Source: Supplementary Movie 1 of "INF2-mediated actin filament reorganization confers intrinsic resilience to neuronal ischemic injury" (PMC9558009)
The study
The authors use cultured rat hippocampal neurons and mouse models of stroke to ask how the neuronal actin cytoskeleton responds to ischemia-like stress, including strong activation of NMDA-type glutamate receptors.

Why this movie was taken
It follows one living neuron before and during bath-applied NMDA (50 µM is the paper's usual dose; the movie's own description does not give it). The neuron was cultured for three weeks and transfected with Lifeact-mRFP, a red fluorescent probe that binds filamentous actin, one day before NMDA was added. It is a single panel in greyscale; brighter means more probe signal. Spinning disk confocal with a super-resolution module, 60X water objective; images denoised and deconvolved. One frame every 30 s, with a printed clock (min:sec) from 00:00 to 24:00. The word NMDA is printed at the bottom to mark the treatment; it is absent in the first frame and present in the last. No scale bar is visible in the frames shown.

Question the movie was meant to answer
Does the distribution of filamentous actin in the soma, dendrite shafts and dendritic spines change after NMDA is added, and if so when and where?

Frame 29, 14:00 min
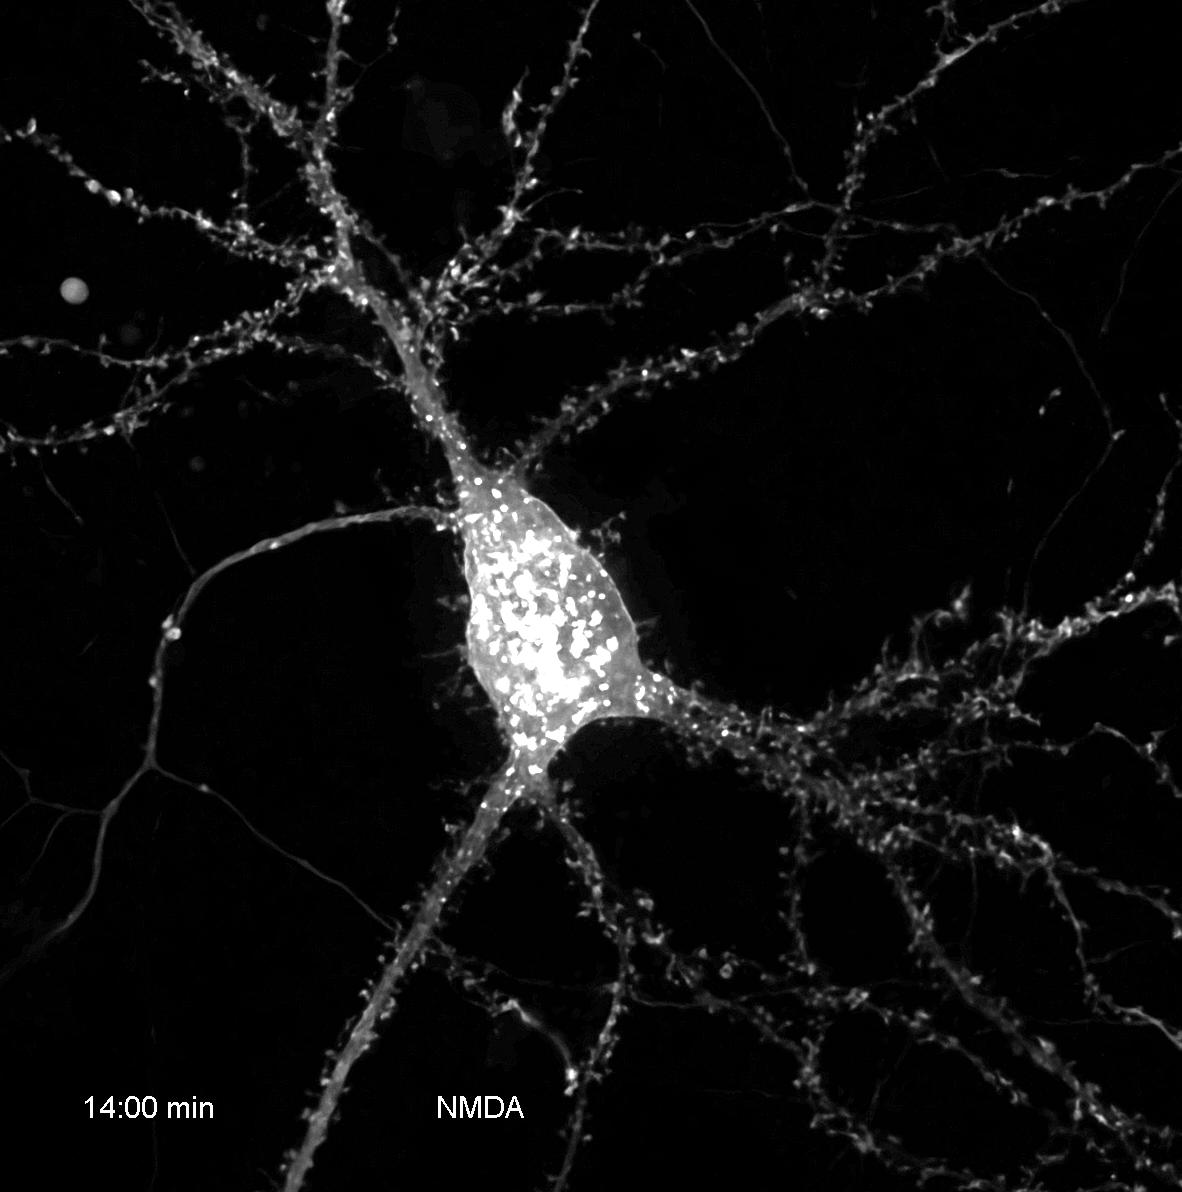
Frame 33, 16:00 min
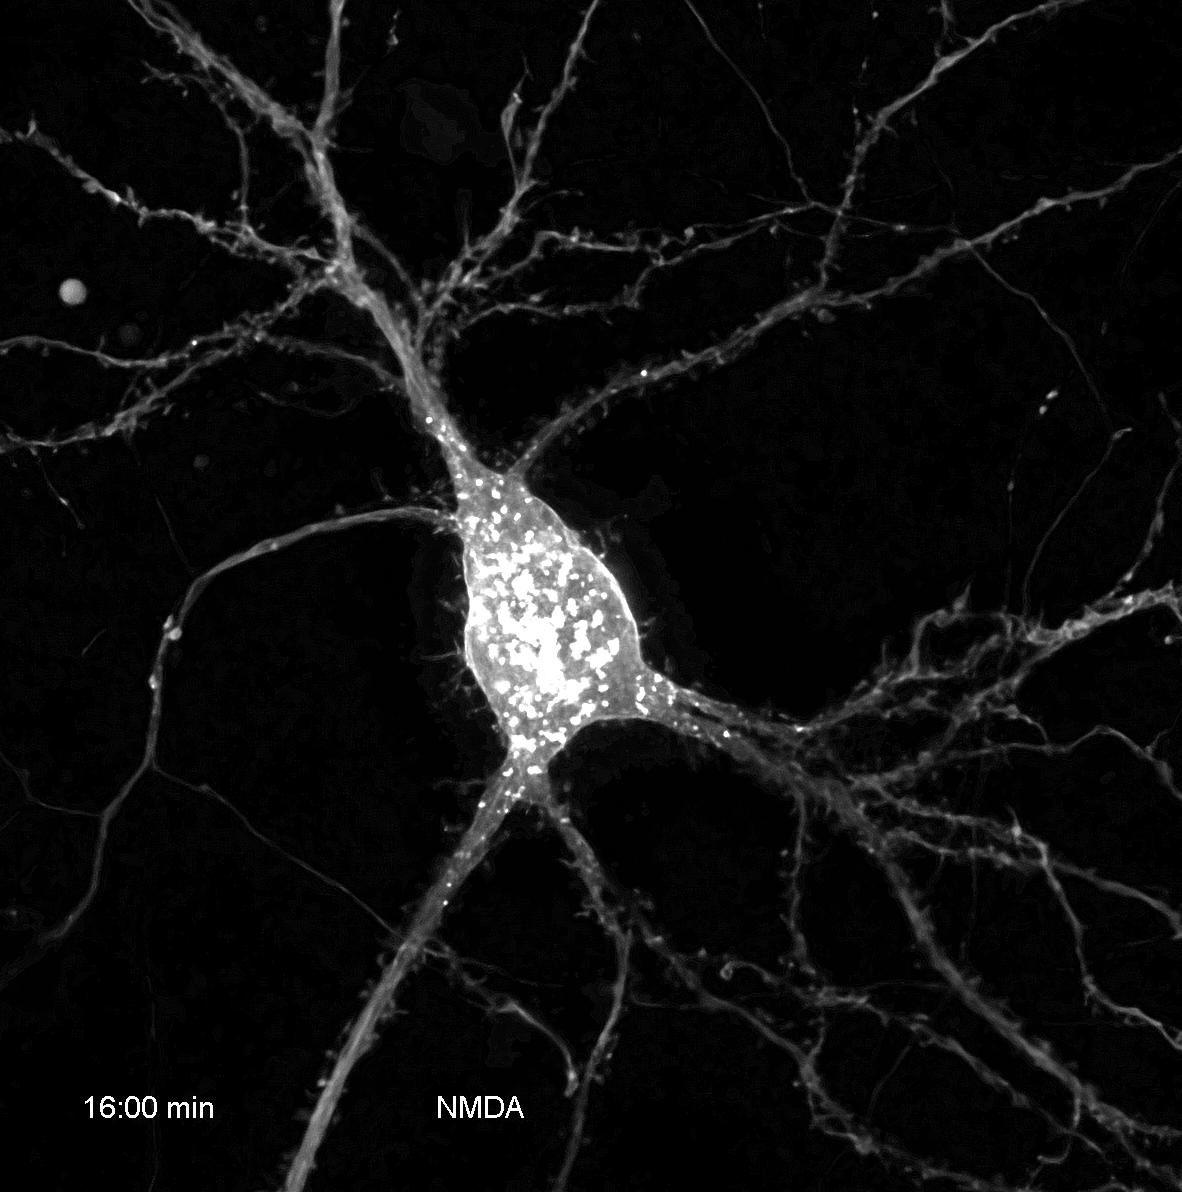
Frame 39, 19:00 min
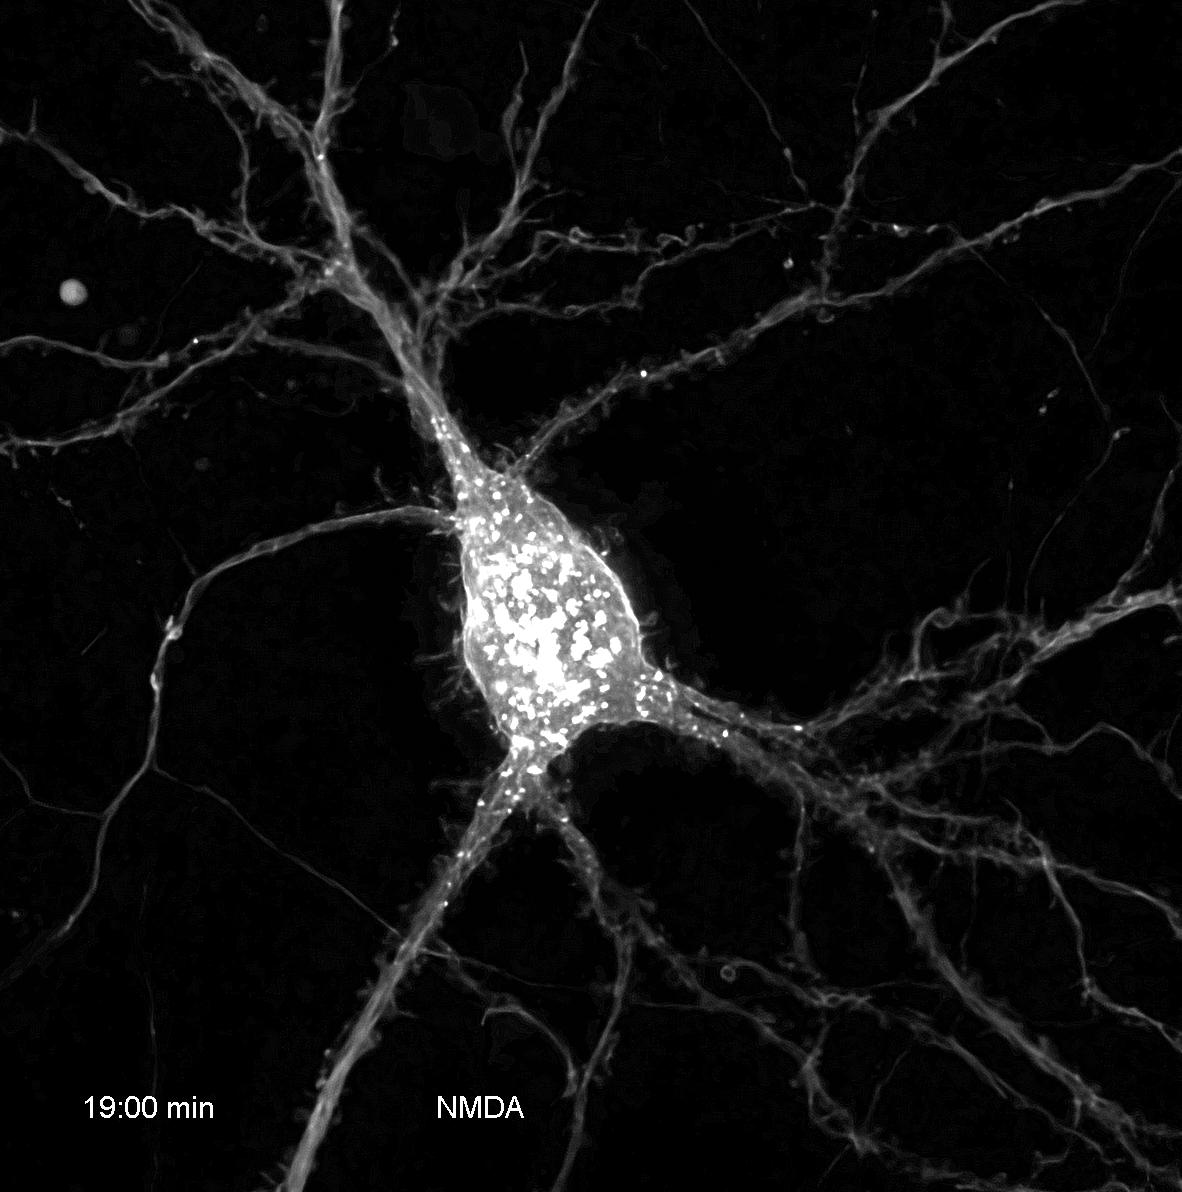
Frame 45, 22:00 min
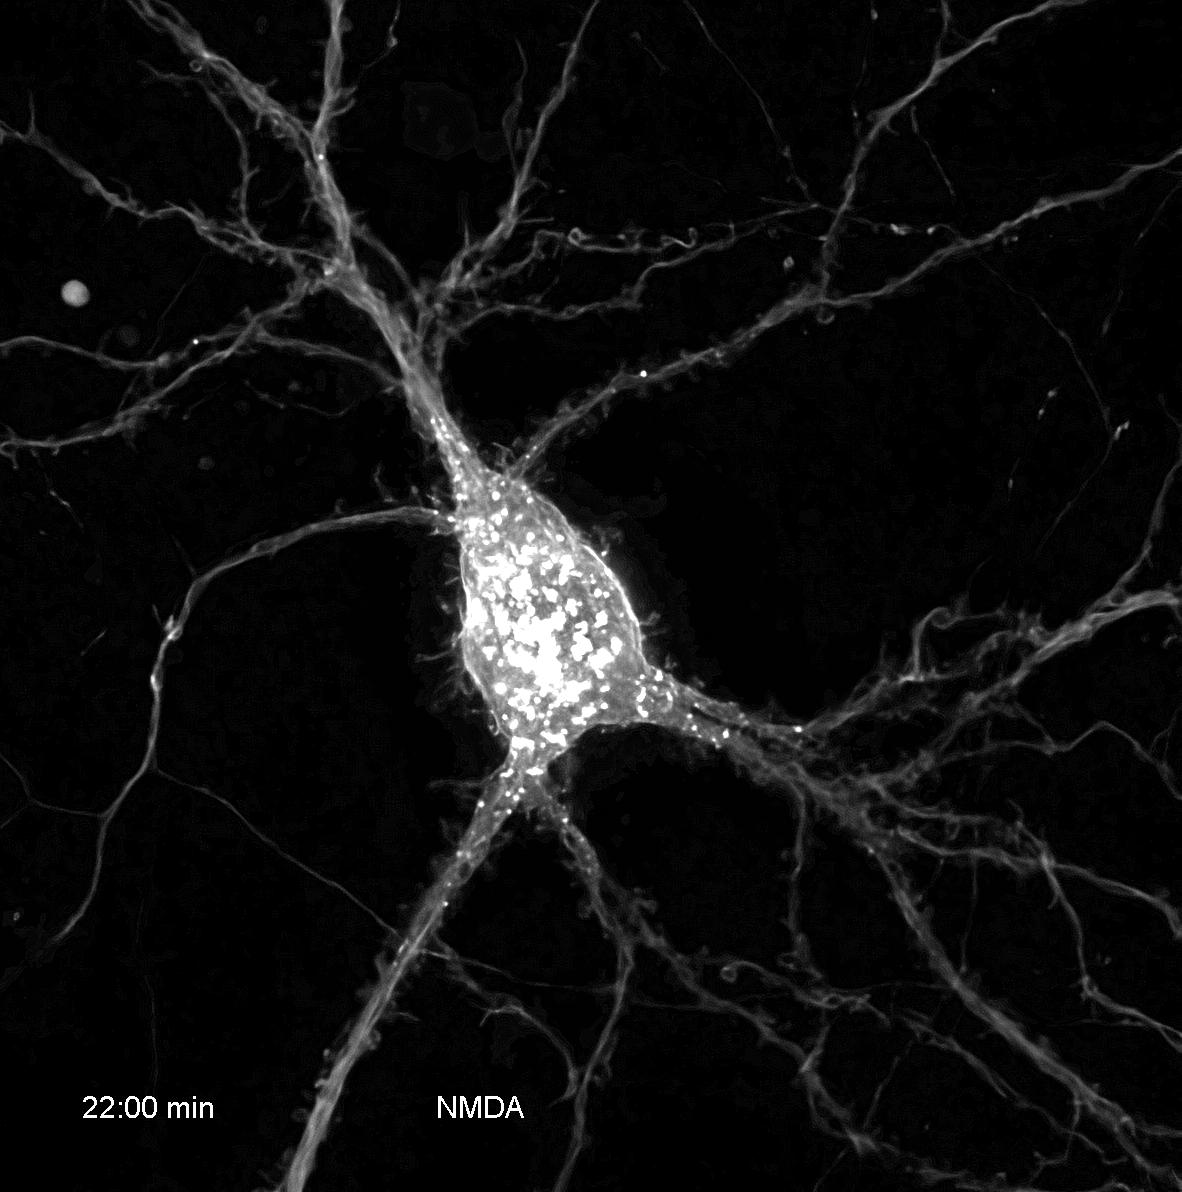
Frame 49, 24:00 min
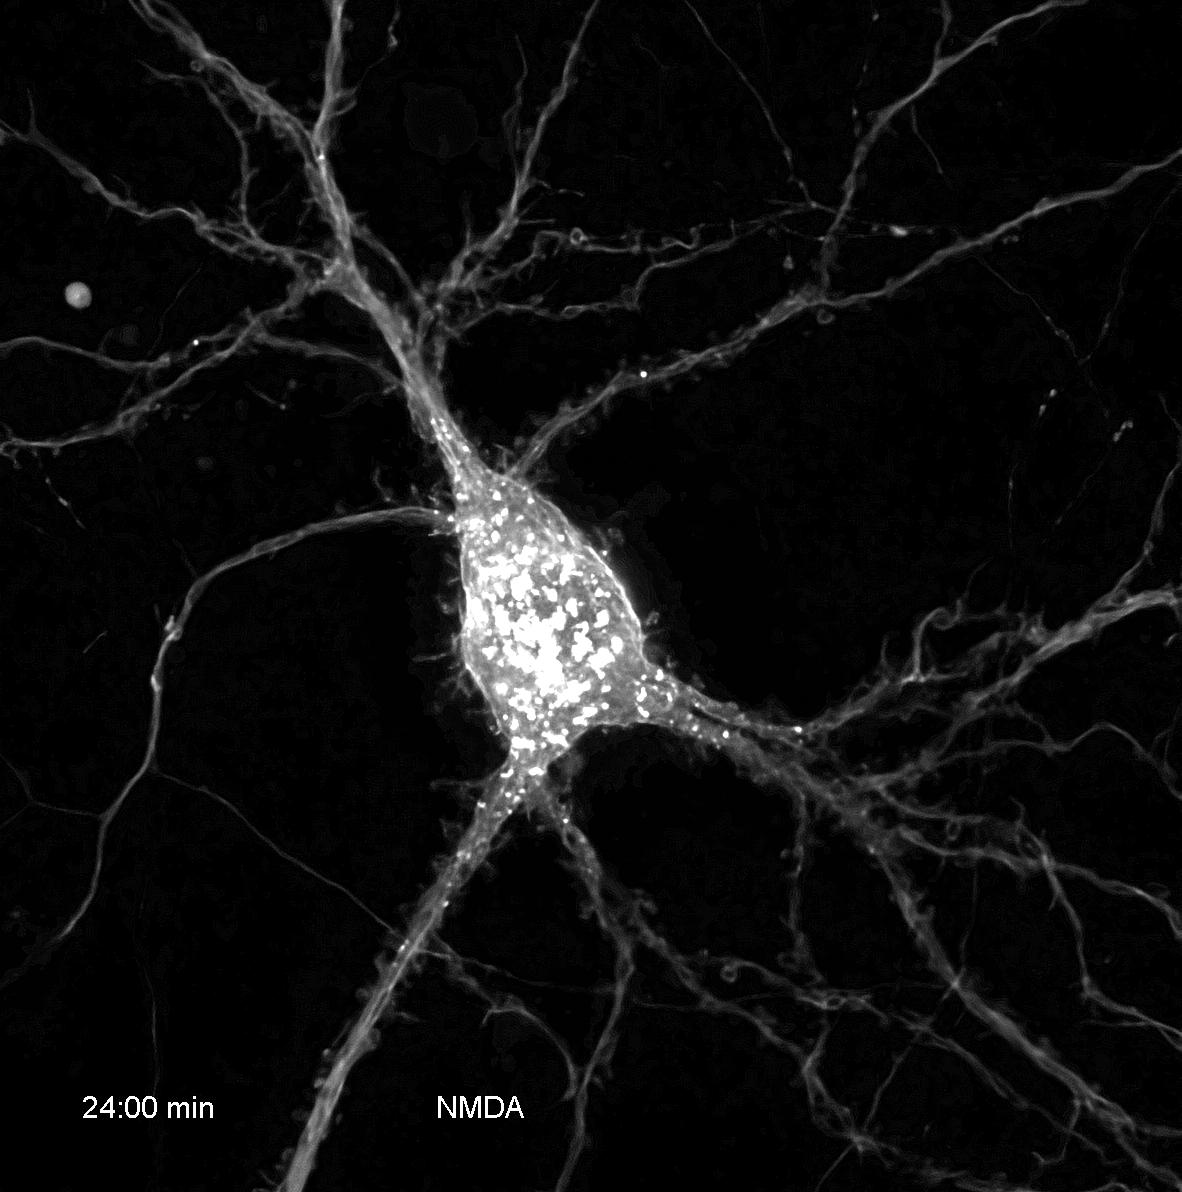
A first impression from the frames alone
Bright soma puncta survive when spine actin is lost. Seen: many compact, often saturated puncta persist in the soma and dendrite bases after spines empty, and look rounder and coarser than at the start. One class of probe-rich structure therefore resists the signal that empties spines. Inference: stable actin patches, actin around organelles, or mRFP accumulated in lysosomes, since red coral-derived proteins are known to survive in acidic compartments. If lysosomal, these puncta should not be counted as filamentous actin.

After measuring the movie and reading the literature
Bright cell-body dots outlast loss of spine actin
In one neuron, when NMDA makes the actin probe leave the dendritic spines, a small set of bright dots on the dendrite shafts and a dense cluster in the cell body stay lit; what they are was not tested, but red protein stored in vesicles fits better than actin.

What was not tested comes first: nothing in this single-channel movie of one neuron can say what the dots are. No lysosome marker, phalloidin or latrunculin test exists for this cell.

What is seen. Spines hold most of the Lifeact-mRFP signal until about frames 27-32, when they empty and shafts and soma rim fill with fibres. Of 570 dots outside the soma at frame 24, 33 kept at least 70% of their contrast; matched intervals before and after the switch gave 52% and 54%. Survival depends on place: 23 of 138 dots on shafts against 10 of 432 off them, although both classes behaved alike before the switch (52% each). So a resistant minority exists, nearer the soma and on shafts. It is a minority even there: within 60 px of the soma only 14 of 69 survived. The first reader's wording holds for the soma cluster and for some dots at dendrite bases, not for most of them.

In the soma the number of dots is steady and the bright pattern overlaps well above chance, but about two thirds of peaks are clipped, so brightness there is unknown. 'Rounder and coarser' is not supported.

What they may be. Filamentous actin is doubtful for the soma cluster: four SiR-Actin somata lack it, one phalloidin-stained neuron after NMDA has fibres without it, and one GFP-F-tractin dendrite after NMDA shows no bright residual dots. Red coral proteins resist lysosomes and collect there after cleavage. I put vesicular mRFP at about 60%. Evidence the other way: a spiny neuron in Fig. 5c has F-actin spots over its soma, SiR-Actin soma puncta rise to 13.4 per 10^4 px, shaft actin patches can be stable, and dots fixed early were no likelier to survive (5.5% vs 6.5%). Stable patches remain at about 20%.

The paper shows several such dots in Fig. 2d, very probably this same dendrite, without comment in the passages read. Its main conclusion does not rest on them, since fibres appear with phalloidin and SiR-Actin too. The practical point is narrow: soma or shaft Lifeact-mRFP measurements should avoid them.

A steadier soma pattern after the switch recalls INF2-dependent lysosome freezing, but the rise is gradual, starts early and is confounded by spine loss. I rate it a lead only. Nearest opened paper: PMC3931630; what is left as new is small.

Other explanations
1. Stable F-actin patches, about 20%. For: shaft patches are fixed for 60 min and tolerate latrunculin better than spine-base ones (PMC6669925); survivors favour shafts; Fig. 5c soma spots. Against: no such soma cluster after NMDA in Fig. 2a or Movie 2; early-static dots do not survive more often.
2. Actin on endosomes, lysosomes or ER contacts, about 10%. For: INF2 acts there (PMC11245118 abstract) and INF2 staining is punctate in dendrites (Fig. 5b). Against: the dots predate NMDA and their contrast does not rise.
3. Saturation. Rejected for dendrite dots (median raw peak 189 at frame 24, 195 at 37); not excluded for soma brightness.
4. Focus, drift, repeated frames. Rejected: drift under 1.5 px, soma sharpness 9.0-10.4, frame-to-frame correlation below 1. Dips at frames 10 and 28 were left out of a check.
5. Spines overlying soma and shafts: explains most dots that vanish and the tidier look, not the 33 that stay.
6. Cofilin rods: unlikely; the paper found none at 5 min and few at 30 min of NMDA (Supplementary Fig. 9), and these dots predate NMDA.

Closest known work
Nearest: PMC3931630 (passages read), mRFP/mCherry persist in lysosomes and tags are cleaved there. Same proposed mechanism; lysosome-targeted cargo in non-neuronal cells. Left as new here: only that such a resistant set is seen in a Lifeact-mRFP neuron while spines empty, identity unproven. PMC10085801 (passages read): cleaved red tags give false lysosomal signal, in worms. PMC9674635 (passages read): red aggregates are LysoTracker-positive; mitochondrial fusions in amniotic cells. PMC6669925 (passages read): stable dendritic actin patches; main biological rival, no excitotoxic NMDA. PMC5140269 (passages read): INF2-dependent freezing of lysosomes after ionomycin or injury, non-neuronal; nearest to the novel case. PMC11245118 (abstract and keyword passage): INF2 alters lysosome motility. Katayama 2008: seen only as a reference. PMC9558009: source.

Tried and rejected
Nearest-maximum tracing jumped between spines; its ratios and step lengths were dropped for linked detections with interval controls, chance positions and an unselected shaft/off-shaft test. Rounding and coarsening not supported. Early fixity did not predict survival. Soma brightness untestable because of clipping. Debris sphere as brightness reference: maximum 177, 164, 194 at frames 24, 31, 49, no large rescaling. Three searches found no neuronal Lifeact example; a fourth found tag-cleavage papers.

